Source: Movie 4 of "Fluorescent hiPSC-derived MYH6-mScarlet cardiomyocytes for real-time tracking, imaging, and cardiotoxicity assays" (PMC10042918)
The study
The authors use CRISPR-Cas9 to make a human induced pluripotent stem cell line (D103-4) whose cardiomyocytes carry a red fluorescent reporter. They test it for following differentiation, culture on biomaterials, and drug responses in living cells.

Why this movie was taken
It belongs to a set in which reporter cardiomyocytes are filmed with one of five drugs with known cardiac side effects, or with vehicle. Here the drug is doxorubicin, an anthracycline, at 5 µM. Red is mScarlet knocked in at the MYH6 (alpha myosin heavy chain) locus with a 2A peptide between the two proteins; only MYH6-expressing cells should make it. Doxorubicin can itself fluoresce orange-red (general knowledge, not discussed in the paper). Single panel, apparently flat (2D) culture, automated live imaging at 37 °C. The printed clock runs from 0 to 120 hours; about 31 distinct frames. No scale bar is visible in the frames shown.

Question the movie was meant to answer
Do the shape, contacts and red fluorescence of cardiomyocytes change during doxorubicin exposure, and if so, how and when?

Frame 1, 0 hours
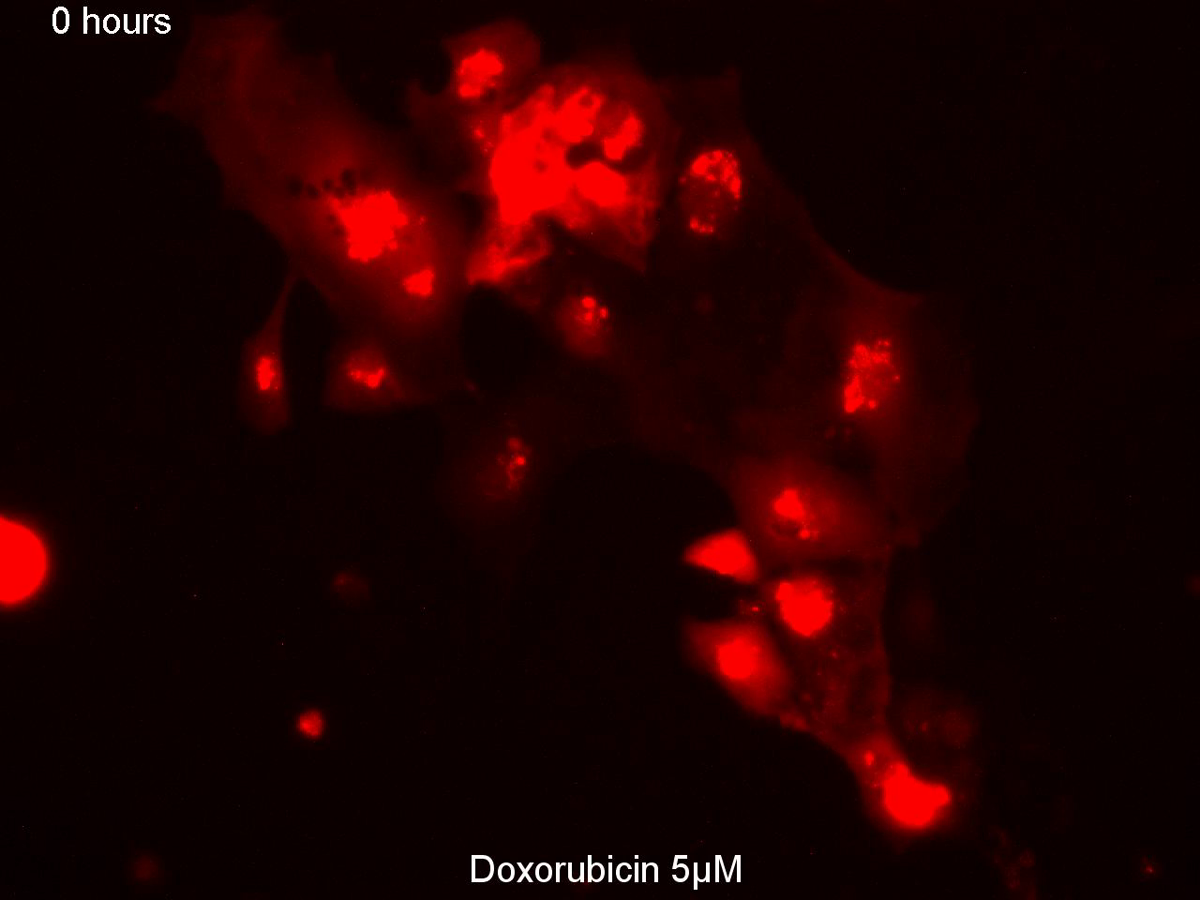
These human stem-cell-derived cardiomyocytes form a small connected island, spread thin on the substrate and joined across broad sheets of cytoplasm, with cell-free gaps between some of them. Each expressing cell makes alpha myosin for its sarcomeres and, from the same transcript, mScarlet that the 2A peptide separates from the myosin. The reporter therefore marks MYH6-expressing cells and fills their cytoplasm, but it does not show sarcomeres or beating.

Doxorubicin is known from other work to intercalate into DNA, trap topoisomerase II and damage mitochondria. The beta form is the main target in mature heart cells, but younger stem-cell-derived cardiomyocytes can express mostly the alpha form (PMC6584544). The experiment asks whether such injury makes these cells retract, lose contacts or lose reporter.

At 0 hours most cells are still flat and attached, with angular edges and thin processes, so the island looks structurally intact. Expression or accumulation is uneven: faint cytoplasm surrounds intense granular clusters, probably near nuclei. These may be mScarlet held in lysosomes, since it stays fluorescent there in other animals' cells (PMC10085801), or autofluorescent lysosomal material. The companion vehicle culture starts with similar clusters, so doxorubicin's own fluorescence is not needed to explain them. A few compact, saturated bodies, some isolated from the island, may be rounded or dying cells; vehicle has these too, so some stress probably predates any drug effect.

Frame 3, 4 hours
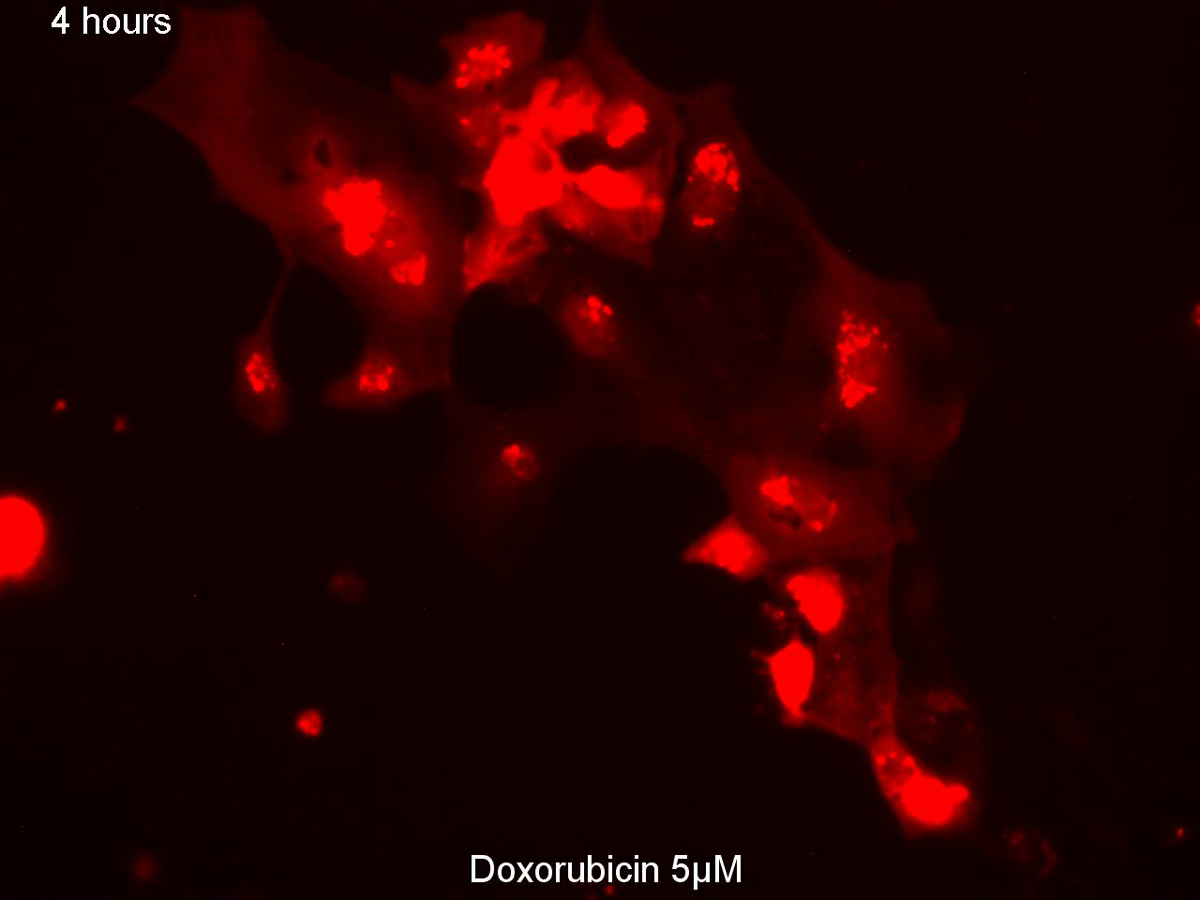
The island keeps most of its attachments after 4 hours, but its cytoplasm is already drawing back in two places. The round gap at its centre widens from a narrow oval to a near-circle, gaining roughly 60% in area, probably because tension in the surrounding sheets pulls its thin margins back. One cell bordering the large gap has also pulled in: spread at 0 hours with a broad dim skirt, it is now a compact spindle with fine spikes on its gap-facing side. These are probably retraction fibres, membrane threads left at adhesions as actomyosin draws the cell body inward. Its greater brightness probably reflects the same mScarlet packed into a thicker cell, not more MYH6 expression. The wedge-shaped cell just above goes slightly the other way, showing more dim cytoplasm around its core, so retraction is local rather than general.

Near granule clusters in two spread cells, dark, vacuole-like spaces have changed shape or become clearer, though sharper focus may contribute. No new nucleus-shaped signal appears across the field, so doxorubicin fluorescence is not obvious. Retraction this early could be drug injury or ordinary remodelling.

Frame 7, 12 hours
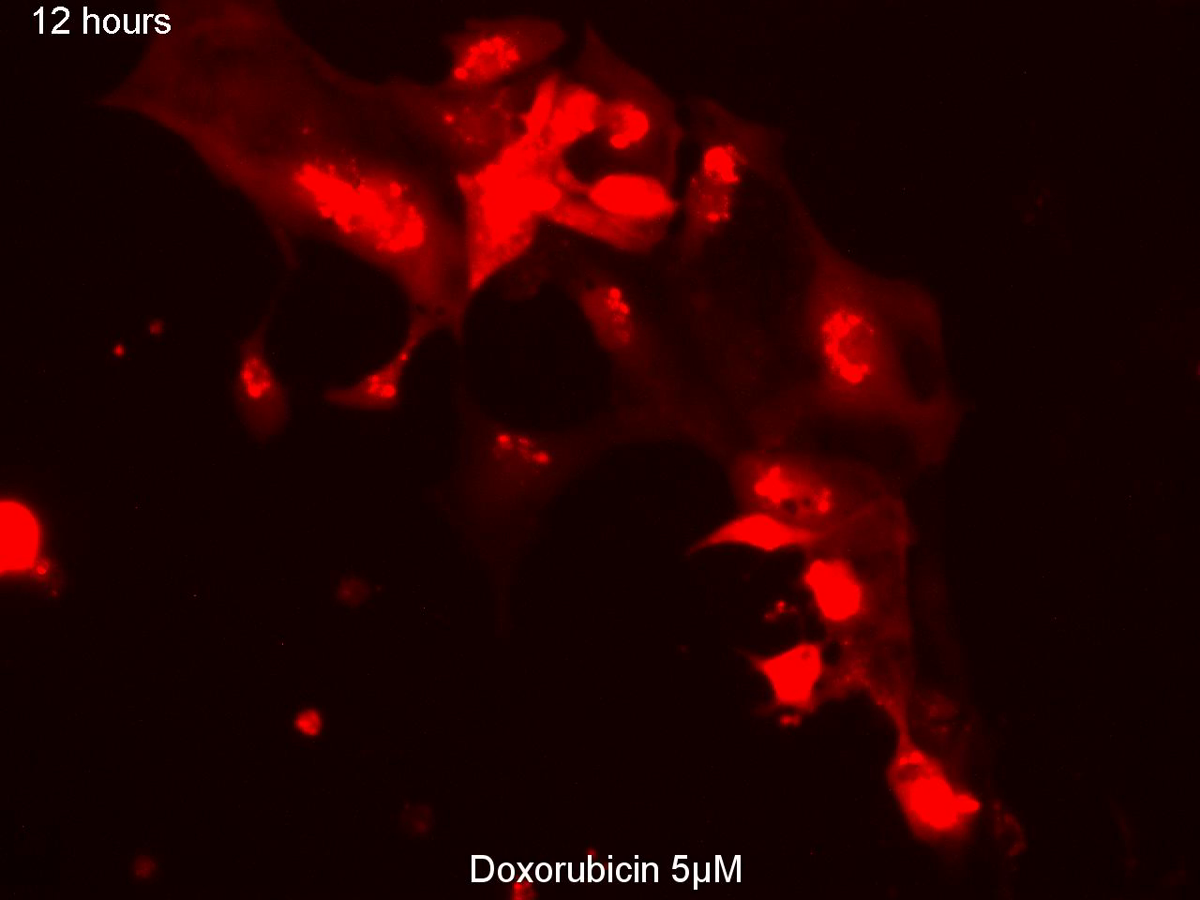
The island is losing spread cytoplasm at several edges while most cells stay attached, consistent with actomyosin tension outpacing adhesion. The round gap at its centre keeps growing, by about 14% in area between 4 and 8 hours and by a further third or more by 12, and a flanking cell's granules string out along the rim. The wedge-shaped cell is drawn into a thin crescent with a concave free edge. Near the island's tail, the sheet joining the retracted spindle to the last cell has already hollowed inward by 8 hours, and by 12 that cell hangs on a narrow strand.

Retraction is neither uniform nor one-way. The large cell at the opposite end extends its outer tip slightly, and its dark vacuole-like space has closed, so that feature was not progressive vacuolation. The spindle has become polygonal rather than rounding up.

MYH6 reporter signal persists, with no general loss. Early doxorubicin injury to the cytoskeleton or energy supply could explain this, but so could ordinary remodelling.

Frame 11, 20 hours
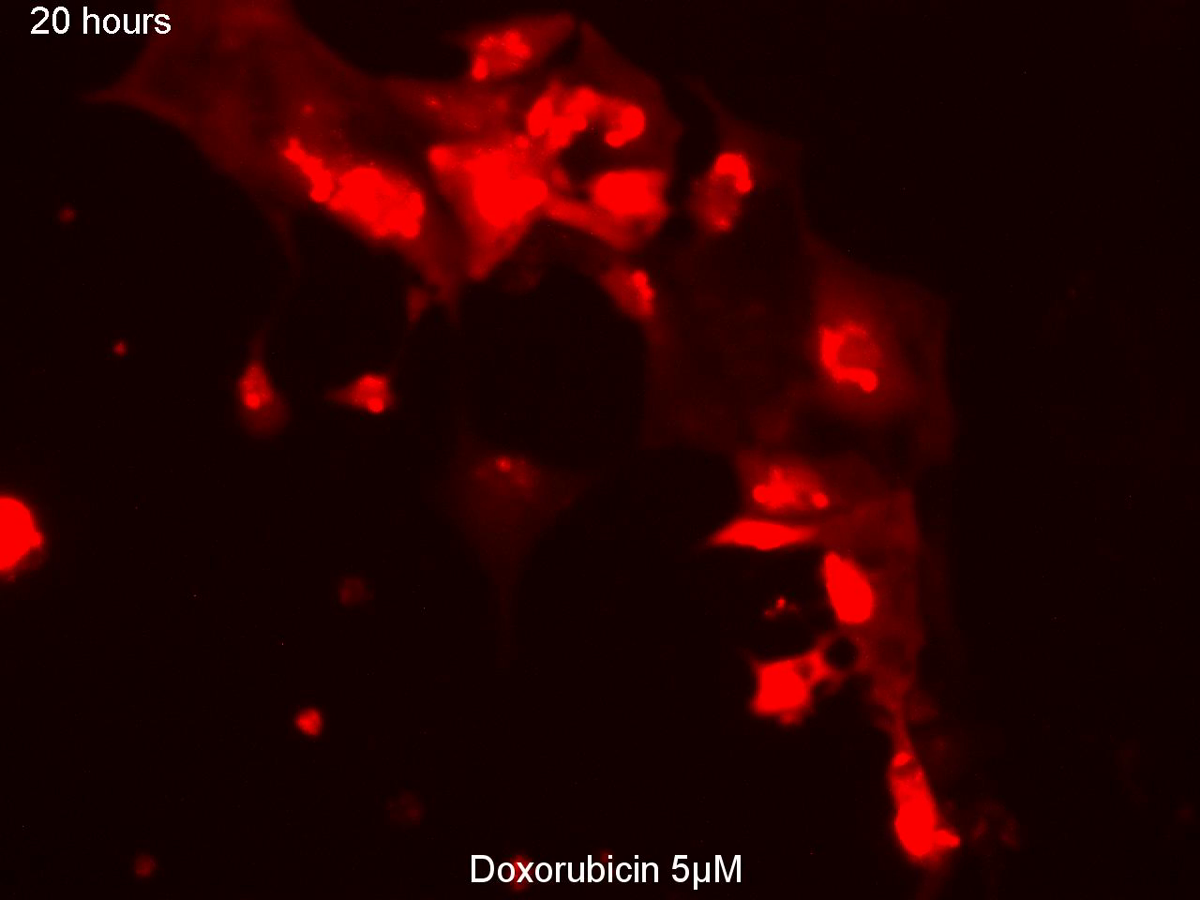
The island is thinning its cell-cell bridges as well as losing spread area, probably because contractile tension keeps pulling on weakening adhesions. The cytoplasmic sheet between the central gap and the larger gap below still spans as a band at 16 hours. By 20 hours only a barely detectable strand crosses there, so the two gaps have almost joined and the dim lower cell has become a small triangle, held also by a faint upward thread. The small cell to its upper left follows the same course: its granule-bearing arm thins to a filament by 16 hours, which still spans faintly at 20 between a stub on the island and a compact body.

Remodelling remains mixed. The bright central cell withdraws its lower tip while pushing out a corner on the opposite side, and the former spindle sends bright arms around a round hole toward the adjoining sheet.

Perinuclear granules look merged into larger lumps at 20 hours, but the whole field is softer then, so this is not evidence of lysosomal fusion. MYH6 reporter persists, so weakening of contacts precedes any general reporter loss.

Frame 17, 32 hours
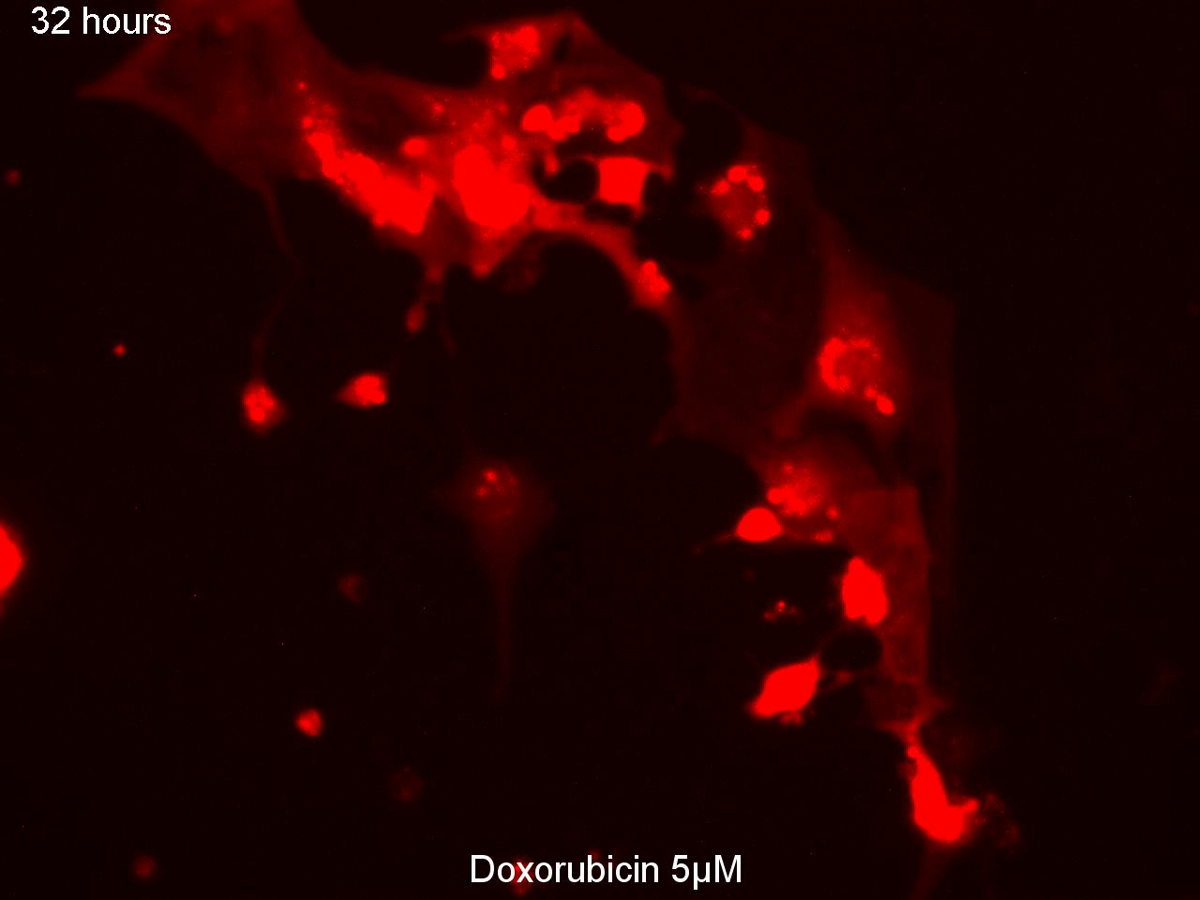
The island is now opening from within: contractile tension appears to draw the sheets between anchor points into arches and cables. A gap is already open beside the small bright cell near the top at 24 hours and rounds out by 28, when others hollow that cell's own margins; the gap above enlarges by 32. The cell is pinched into a square with concave sides, while a thick arm of cytoplasm arches along the rim of the central gap. That gap's last strand to the dim lower cell, a thread at 24 hours, fades beyond detection by 28, so the central and lower gaps merge. Toward the tail, the crescent-shaped cell holds its form at 24 hours, then shortens into a nearly round body with a thin trailing process. The polygonal cell loses its broad arms around the enlarging hole.

Other links thin without breaking: the small outlying cells still hang on threads, one beaded. Separate perinuclear granules are clear at 24 hours; the coarser, fewer globules afterward could be lysosomal enlargement, clustering or defocus.

Outer sheets and MYH6 reporter persist, so this is structural injury, probably doxorubicin-driven though unproven, rather than wholesale death.

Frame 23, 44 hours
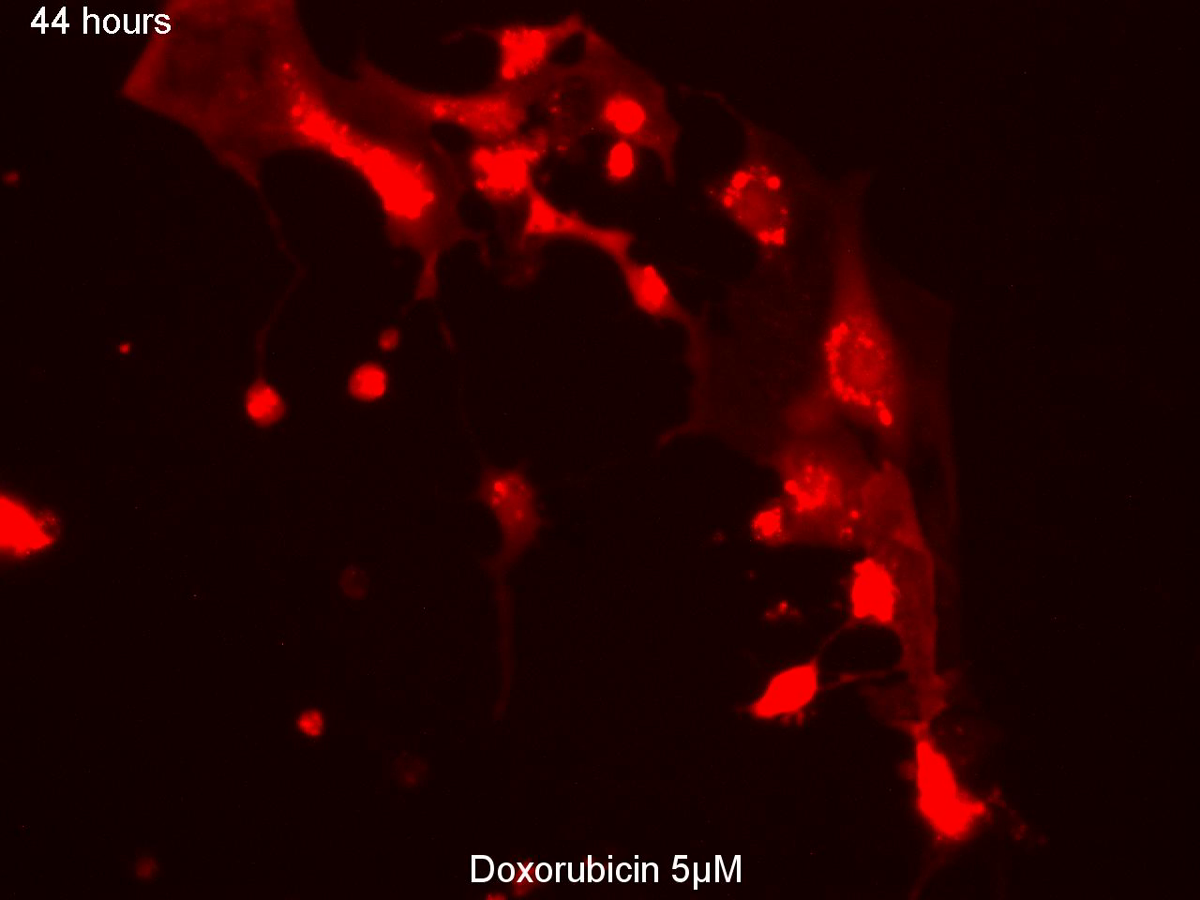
The island's injury has moved from slow thinning to abrupt local failure. Between 36 and 40 hours the bright central cell loses most of its broad, hazy mass, leaving a ragged granular remnant, and part of the neighbouring lobed cluster disappears. Neighbours stay soft at 40 hours, so refocusing alone cannot explain this; lysis or detachment of thick, rounded cells is likely, making this the first clear local loss of MYH6 reporter.

The square cell keeps its anchors until 40 hours, then by 44 its supporting strands part. It recoils to a small oval, and the gaps around it join. That recoil suggests it was held under tension. A new gap separates the elongated bright cell from the central remnant, the island's far tip retracts, and the dim lower cell narrows while keeping its tail. A tethered outlying cell rounds up.

Sharper granules at 44 hours weaken the lysosomal enlargement reading. Several large cells remain spread, so the injury is uneven, and these frames cannot distinguish apoptosis from necrosis.

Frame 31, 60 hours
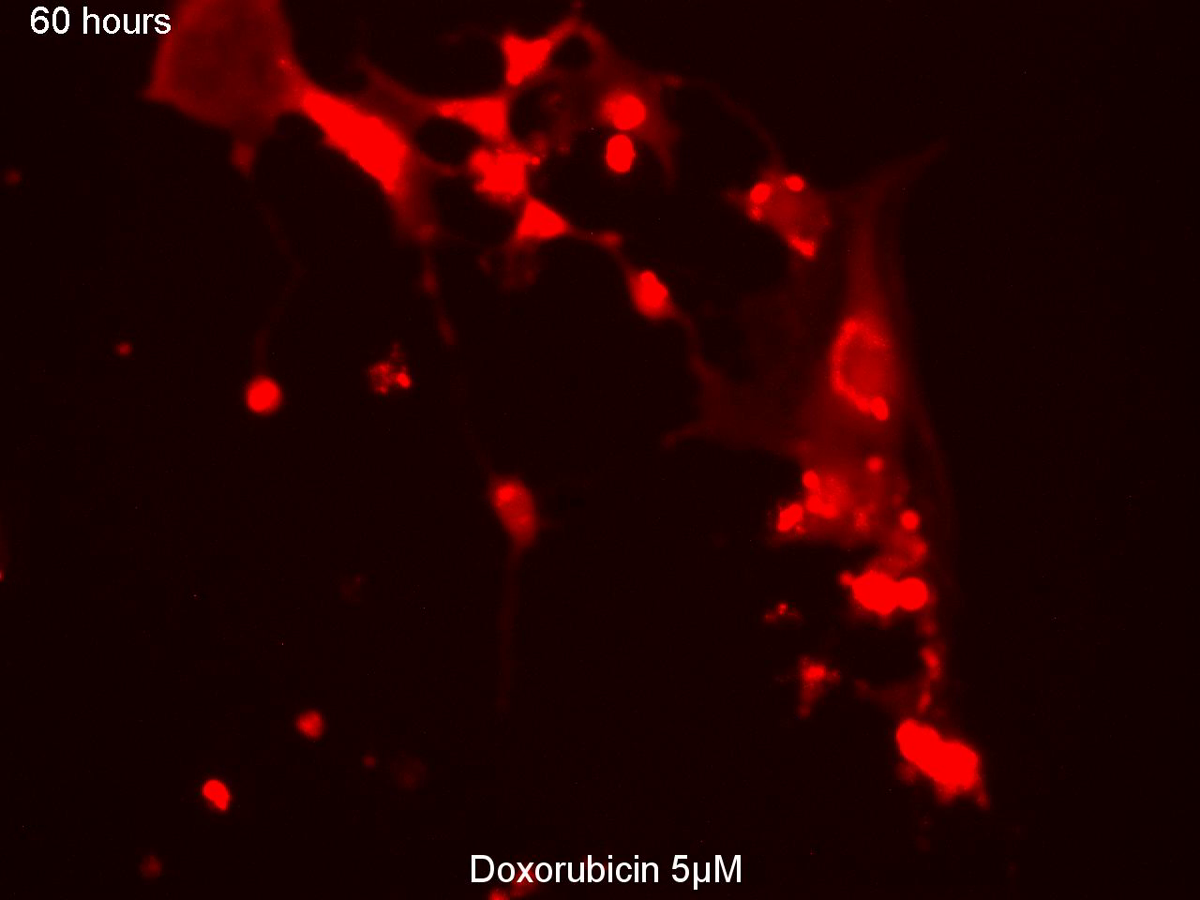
Cardiomyocytes are now dying one at a time, each collapsing fast after a long stable period. A rounded outlying cell below the island breaks into granules between 48 and 52 hours. The bright spindle near the tail keeps its shape until 52 hours, but by 56 it is a small granular remnant still holding thin strands, with about a third of its earlier signal. Losing most reporter while debris stays attached suggests that its membrane ruptured and soluble mScarlet escaped, though detachment of the cell body is possible.

The tail's long sheet is still continuous at 56 hours, then by 60 is a chain of beads and round lobes, and round blebs also stand out on the bright cell beside it. Such blebbing occurs in apoptosis and in necrosis, and neither has a specific marker here.

Elsewhere, tension keeps hollowing the sheets: upper cells become triangles or stars joined by strands, and the outer right sheet narrows around a pointed tip. Several of these survivors remain reporter-positive, so loss of MYH6 signal still tracks cell loss rather than general promoter shutdown. The smoother perinuclear clumps at 60 hours are partly softer focus.

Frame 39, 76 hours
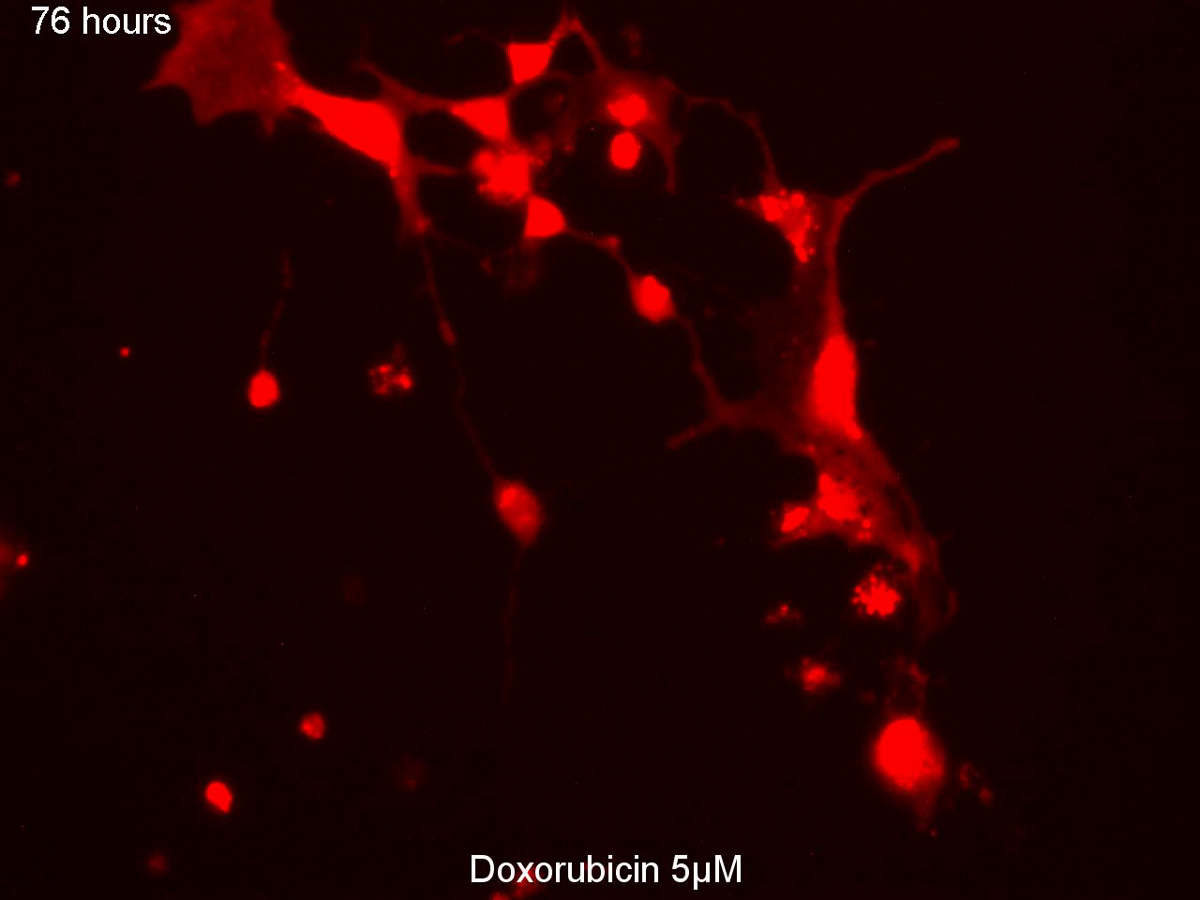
The large outer cell is now giving up its spread form. Its wide sheet draws in steadily between 60 and 72 hours, losing over half its signal by 68; its far tip becomes a thin stalk, and its ring of perinuclear granules is lost inside a bright spindle. This is probably the same reporter packed into a thicker body under tension.

Below it, a two-lobed cell dies in steps: one lobe fades to a ghost between 64 and 68 hours, and the other becomes a granule cluster by 72. A ghost that keeps its outline suggests membrane permeabilisation and escape of soluble mScarlet, leaving retained granules; sharper focus only makes these clearer.

The tail cell rounds up and pulls inward, leaving specks at its former edge, while the beads linking it to the island blur, fade and end as sparse fragments. Nearer the island, the round lobes swell and fade, exposing continuous, vacuolated cytoplasm, which looks more like blistering of a still-connected cell than its breakup into apoptotic bodies.

The upper network mostly persists, reporter-positive, though the large sheet cell retracts its foot from the outlying cell's thread by 76 hours.

